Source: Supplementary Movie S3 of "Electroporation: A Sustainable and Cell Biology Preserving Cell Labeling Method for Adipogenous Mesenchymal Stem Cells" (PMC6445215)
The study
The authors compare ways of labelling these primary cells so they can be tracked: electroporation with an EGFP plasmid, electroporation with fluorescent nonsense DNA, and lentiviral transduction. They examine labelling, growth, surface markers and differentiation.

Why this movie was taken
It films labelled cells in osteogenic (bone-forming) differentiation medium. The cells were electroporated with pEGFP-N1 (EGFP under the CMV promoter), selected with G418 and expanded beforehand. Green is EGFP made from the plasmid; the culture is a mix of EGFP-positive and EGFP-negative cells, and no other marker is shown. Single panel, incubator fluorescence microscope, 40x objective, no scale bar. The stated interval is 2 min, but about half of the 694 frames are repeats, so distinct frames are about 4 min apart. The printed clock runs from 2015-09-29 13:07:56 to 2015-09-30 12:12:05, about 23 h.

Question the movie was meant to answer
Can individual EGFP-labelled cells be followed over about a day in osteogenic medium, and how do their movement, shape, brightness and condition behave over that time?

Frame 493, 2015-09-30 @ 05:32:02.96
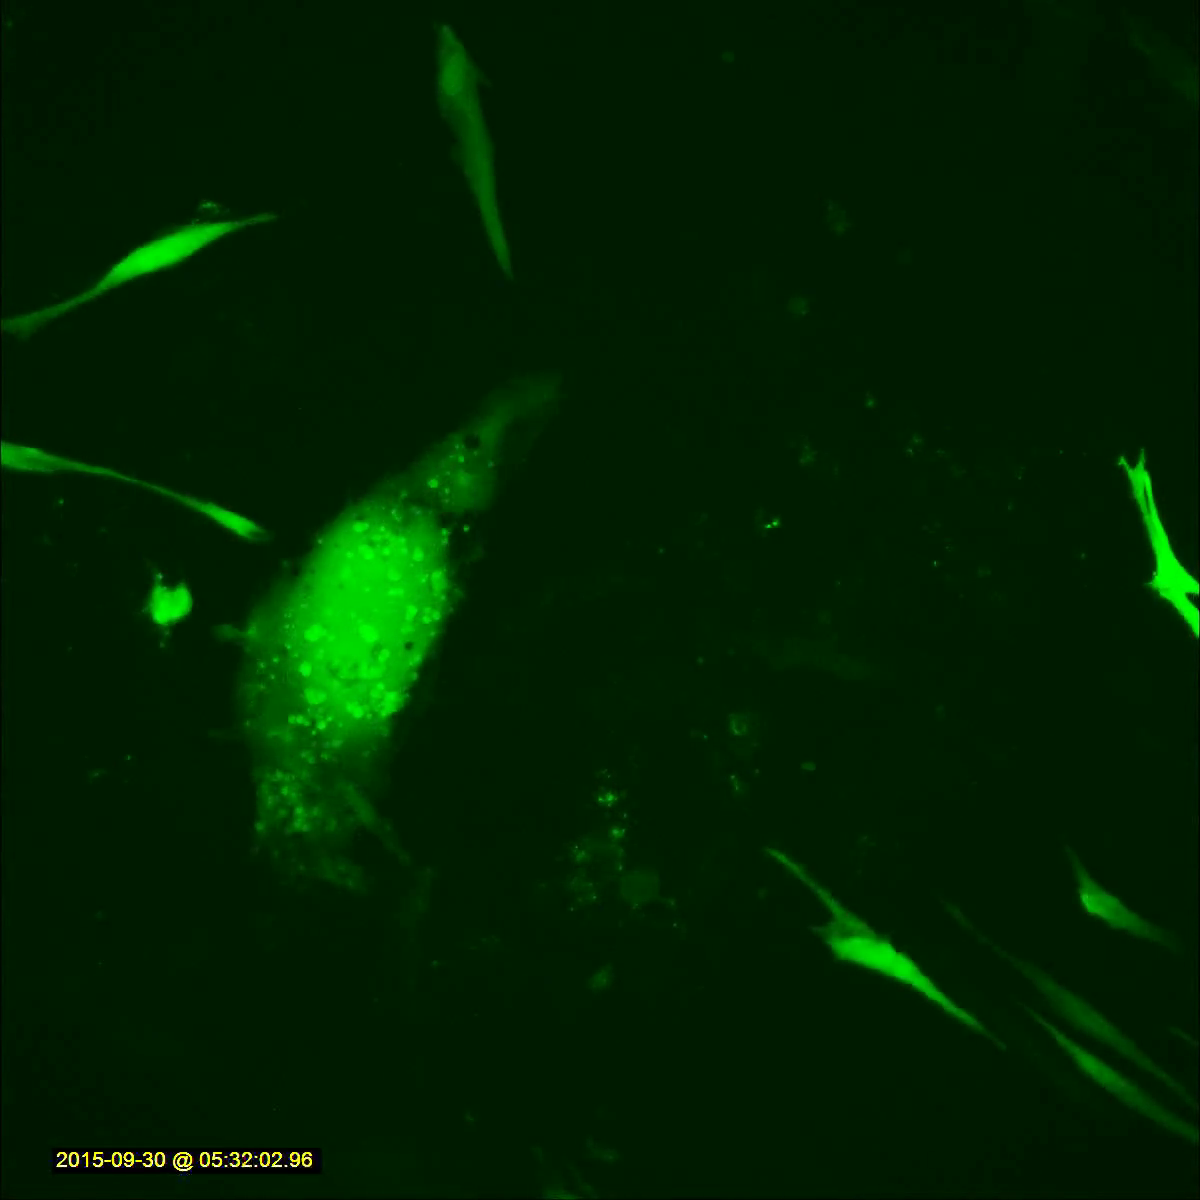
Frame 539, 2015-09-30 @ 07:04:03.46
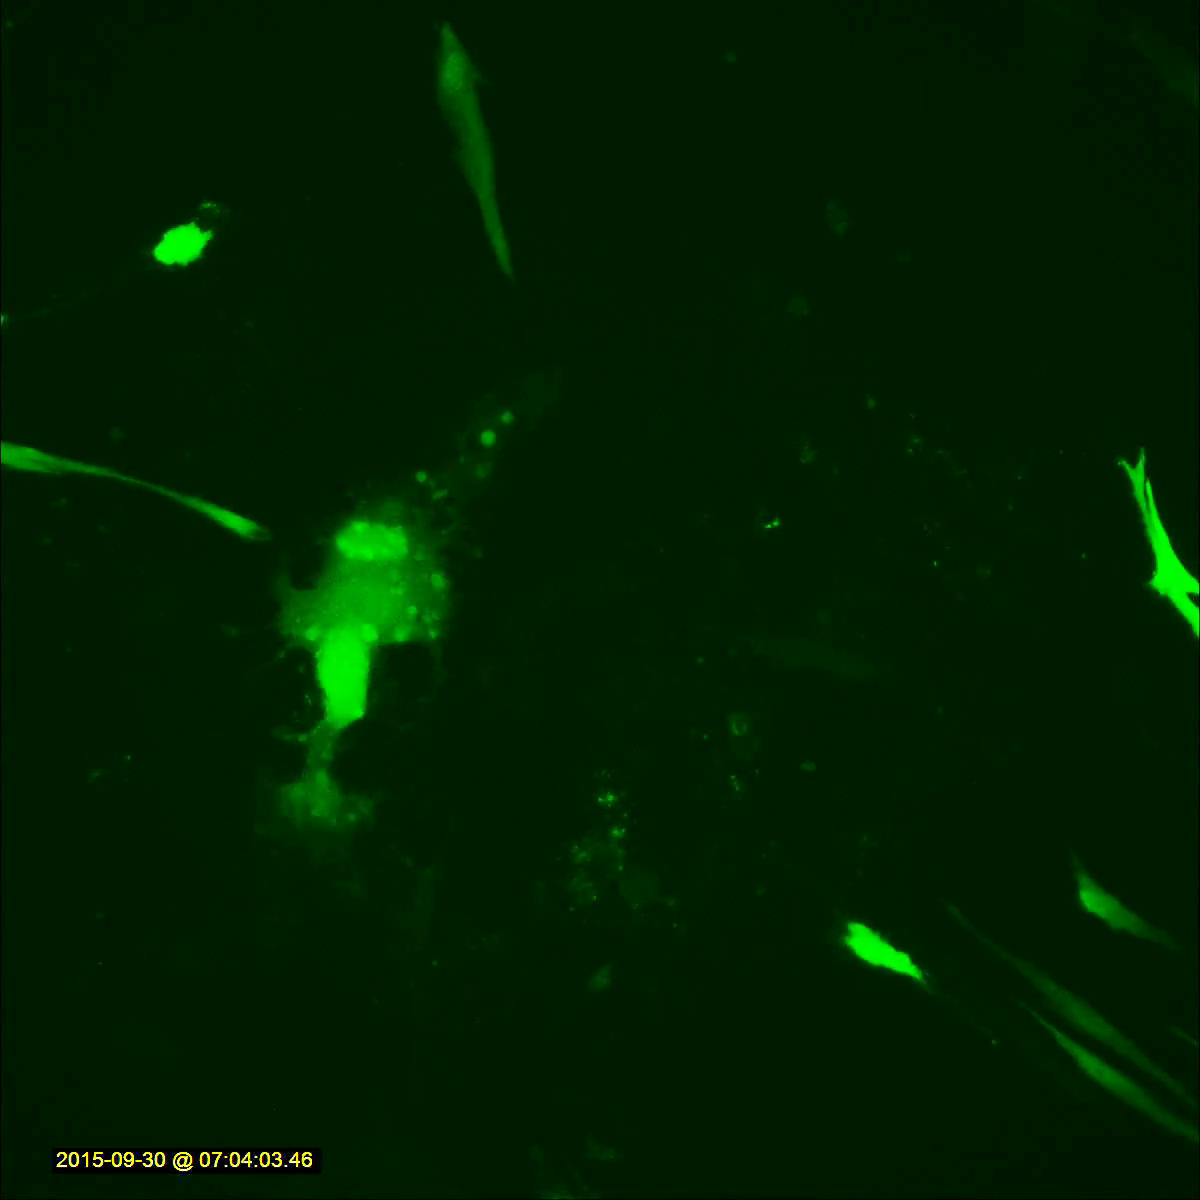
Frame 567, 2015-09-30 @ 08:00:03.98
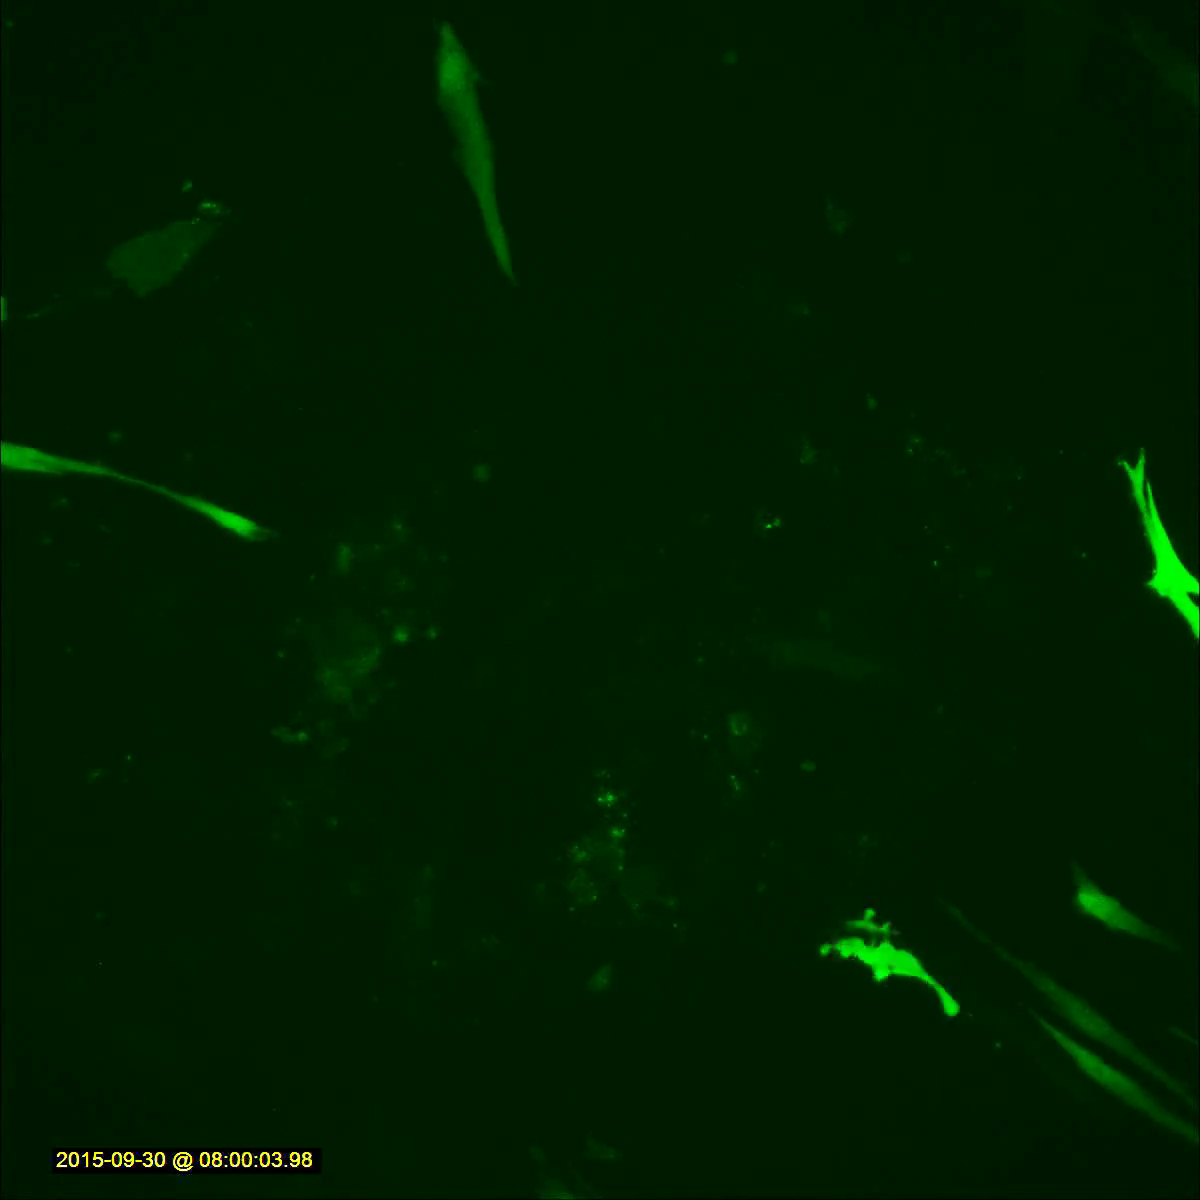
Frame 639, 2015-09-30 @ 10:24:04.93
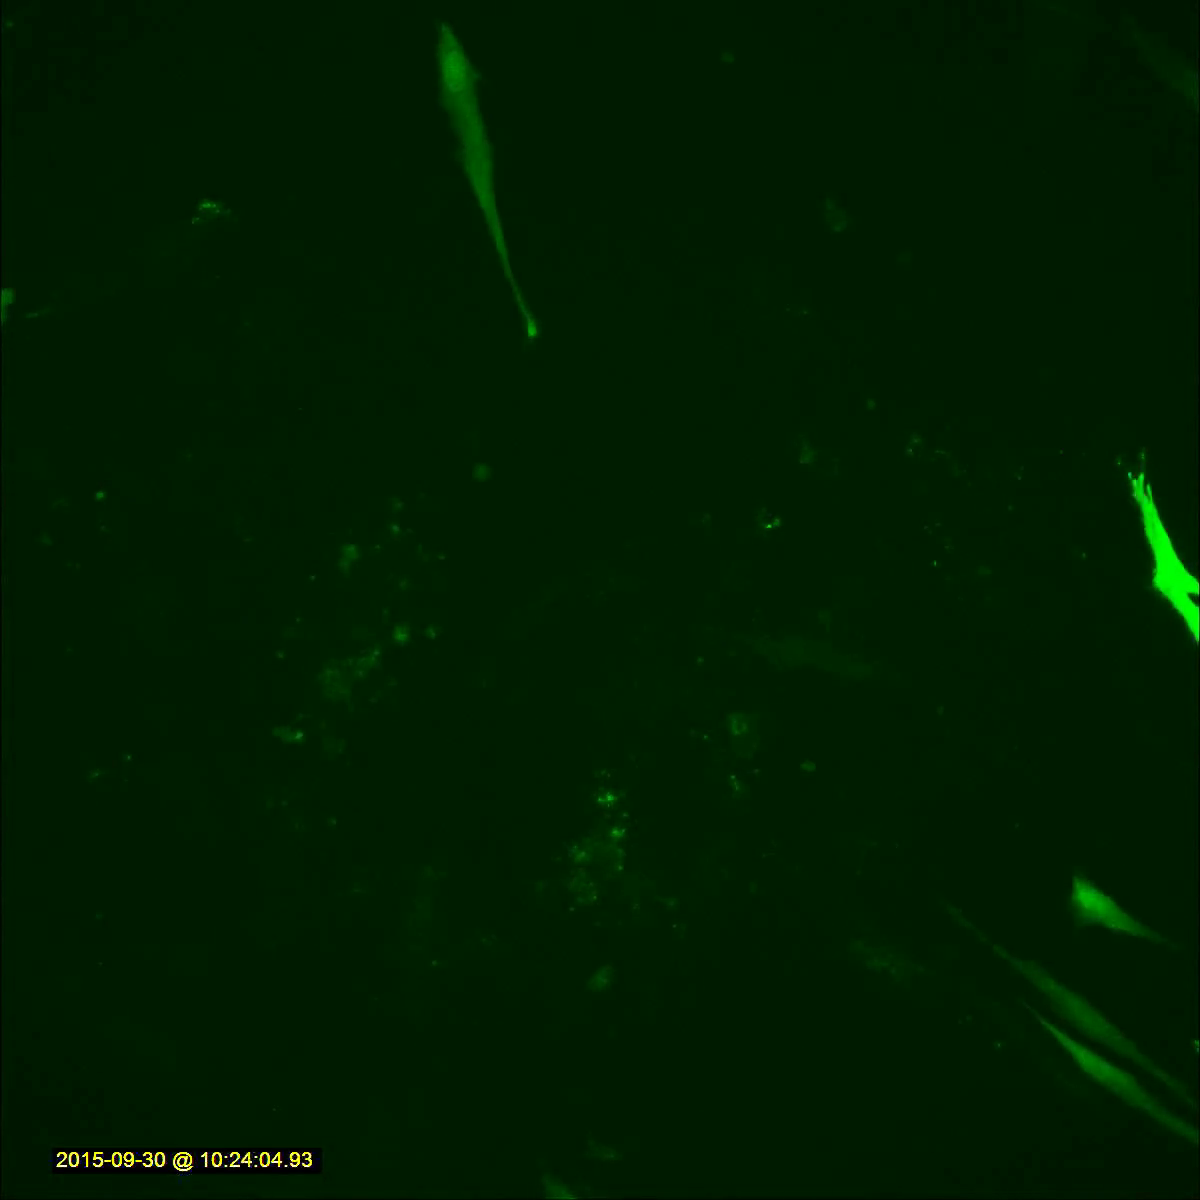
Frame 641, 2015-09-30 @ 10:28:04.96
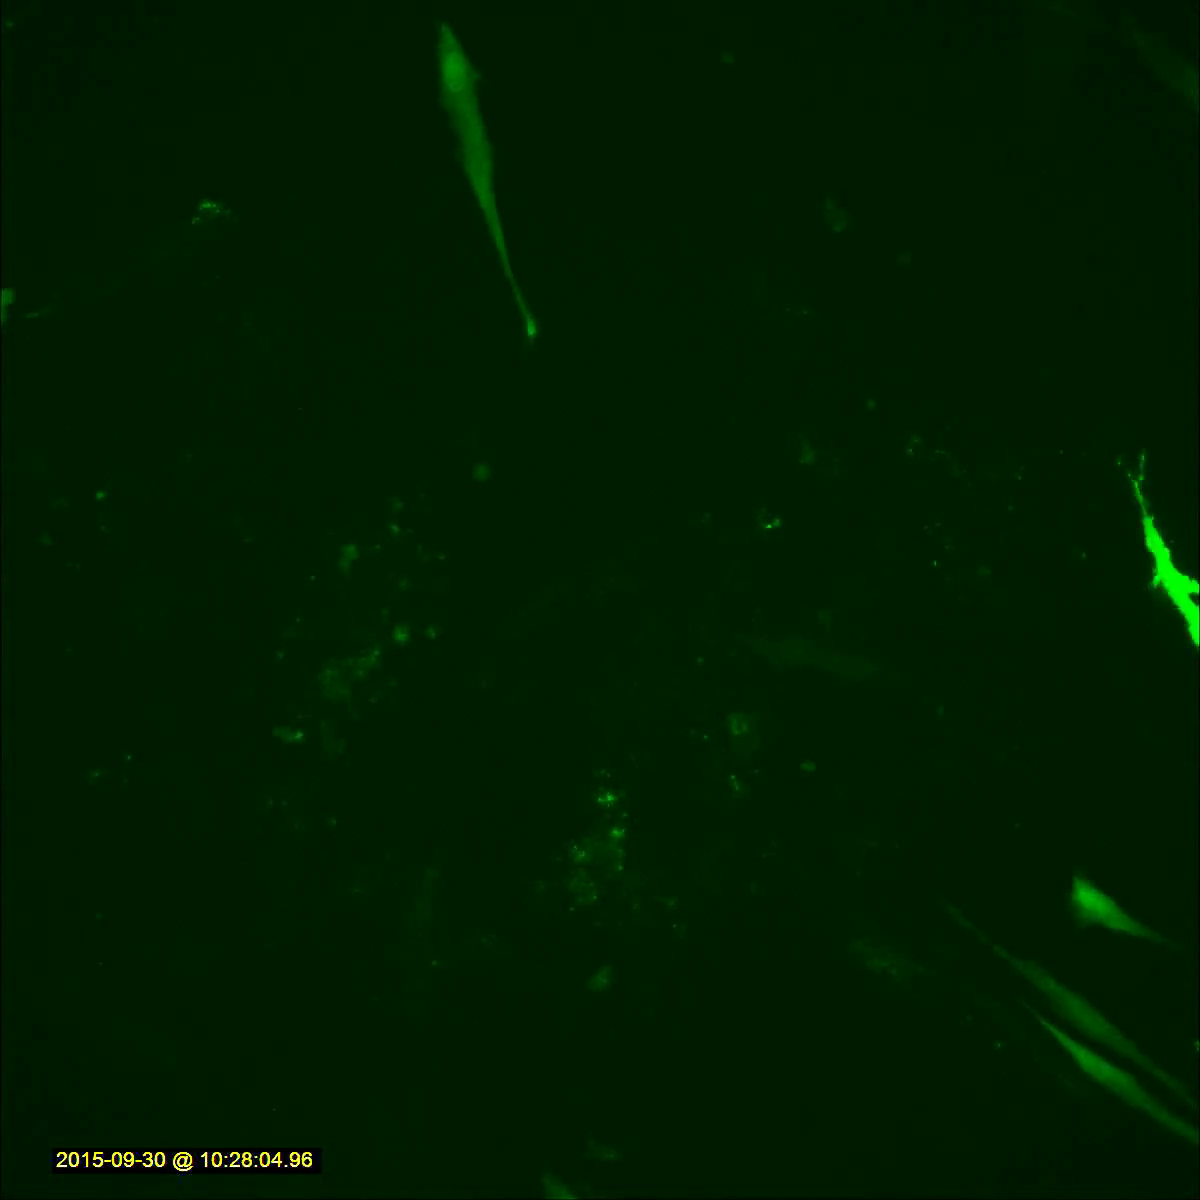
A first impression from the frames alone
Round, partly rimmed dark holes open inside the collapsing giant cell: possible dewetting-like apertures or a swelling vacuole, not simple edge retraction. Seen: by about 06:16 a smooth, nearly circular EGFP-free hole cuts into the giant cell. By 06:52 it is larger, and a faint thin arc still seems to close its outer side. Similar rounded bays with fine rims lie on the left. Established: thin cell sheets can open round tunnels that widen like dewetting films, described mainly in endothelial cells after toxins that disrupt RhoA/actomyosin. Inference: the cell may have torn internally while its outer edge stayed attached. A clear EGFP-excluding vacuole, a fluid bleb, or an unlabelled round body pressed into the cell would look similar. The notes read it only as a notch with retraction fibres.

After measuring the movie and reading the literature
Round bays with late rims before cell death
In one giant labelled stem cell, about half an hour before it lost its fluorescence, five rounded dark bays cut in from its edge, all open to the outside at first, and some later gained a faint thread on their outer side, which looks more like a contracting cell pulling away from anchor points than one tearing open from inside, although adhesion and force were not imaged.

This rests on one cell. No image shows adhesion, actin, membrane or phase contrast, so the cause is inferred and not tested.

The giant EGFP-positive cell fades between about 06:50 and 07:40. Before that, five rounded dark bays cut into its outline. They are not drift or a focus jump. The largest, R1 on the lower right, starts as a dent in the edge at frames 505-507 and grows as a near-perfect arc: fitted radius 17.7 px at 509, 45.3 px at 517, then 43-47 px from 521 to 535. By the scale bar in Fig. 2F this is roughly 0.5 um per minute, to 14 um. The others start at different times between 513 and 521.

The rim is real but late. All five bays are open to the outside at every tested threshold in at least one early frame. Afterwards two close clearly (R1, and L2 beside the neck), two only weakly (R2, L3) and one, L1, never. While R1 grows there is no ridge at its lower right; the thread is present from 523, strongest at 527-535, and vanishes with the cell's EGFP by 543. It lies nearest to the cell edge of frames 475-501, 30-90 minutes earlier, with a median error of 1.5 px.

An opening torn inside the cell, or a walled vacuole, should have an outer side from the start. The order seen fits better with a contracting cell drawn into arcs between anchor points, leaving threads near an earlier outline (about 60%). The cell is losing area while its body brightens. Both parts are known: tension arcs, even beyond half a circle (PMC8391736), and strands left by dying, retracting cells (PMC12528690).

Several measurements go the other way. R1 bows outward. Its thread stands up to 23 px outside the edge of frame 515. A faint film of 41 then 36 grey levels, over background 29, precedes clearing, and the upper-right lamella stays put. Low-threshold closure of L2 and R2 flickers on earlier. Compression may hide a faint rim. A dewetting-like aperture (about 20%) and vacuoles (13%) therefore remain.

The paper shows the notched cell at 17.5 h in Fig. 2F and mentions dead cells; the passages read do not discuss bays. S1 and S2 had no comparable dying giant cell, so repetition is untested.

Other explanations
1. Internal aperture in thin cytoplasm with margin retained (dewetting-like): about 20%. For: near-steady opening then plateau, very circular R1, film of 41 then 36 grey levels before clearing, fixed outer lamella, later rims. Against: R1 starts as an edge indentation; 5 of 5 bays open at every threshold in an early frame; L1 never closes. Described tunnels form in relaxed endothelial cells and open at about 1 um2/s. Needed test, not possible here: membrane dye and actin at higher time resolution.

2. Swelling clear vacuoles or fluid blisters: about 13%. For: round, EGFP-free, rimmed, R1 and R2 share a wall. Against: no outer wall seen while R1 grows, none ever for L1, near-background interior needs a vacuole spanning the cell height. Needed test, not possible: phase image or fluid tracer.

3. Unlabelled round cells pressed into the cell: about 5%. For: EGFP-negative cells are present. Against: five bays within about 30 min during contraction. Needed test, not possible: transmitted light.

4. Artefact: under 1% for the bays; about 2% that the rims are only compression. The moment of rim appearance may be shifted by the codec, since background texture also changes at 523.

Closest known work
Nearest: PMC12528690 (passages opened): retracting apoptotic cells of several types, including fibroblasts, leave thin actin-rich membranous strands within the original boundary. Same: strands near the old outline during death-linked retraction. Differs: induced apoptosis, strands round into vesicles; here the death mode is unknown and threads lose EGFP.

PMC8391736 (passages opened): circular invaginated arcs from line and surface tension, over a half circle on plain substrates. Same: geometry. Differs: living U2OS cells.

PMC5490010 (passages opened) and PMC10959525 (passages opened): dewetting-like tunnels in endothelial cells after RhoA inhibition, opening at thin periphery, up to about 10 um radius, then resealing. Same: round shape, plateau. Differs: through-holes, relaxed cells, faster.

PMC3118192 (abstract only): methuosis, vacuoles then rupture. PMC10165398 (abstract only): rounding with retraction fibres.

Left as new: only the growth course of the arcs and the late rim in one dying human fat-derived stem cell.

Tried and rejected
Drift, refocus, repeated frames as causes of the bays: rejected. Automatic hole area: bays merged with outside space before 519, so circle fits were used. Fixed texture inside R1 as substrate residue: correlation 0.49-0.91 with frame 525, but empty background gives 0.51-0.98, so not evidence. Integrated EGFP as mass balance: peaks near 255, not used. Screen for enclosed gaps: 188 hits in S1 (those zoomed were gaps between or beside cells), 10 in S2 (one site, late, not zoomed); in S3 it missed R1, so negatives do not count. Earlier statement that only R1 and R2 gained rims: corrected by a check, R1 and L2 are the clear ones and R2 is weak.

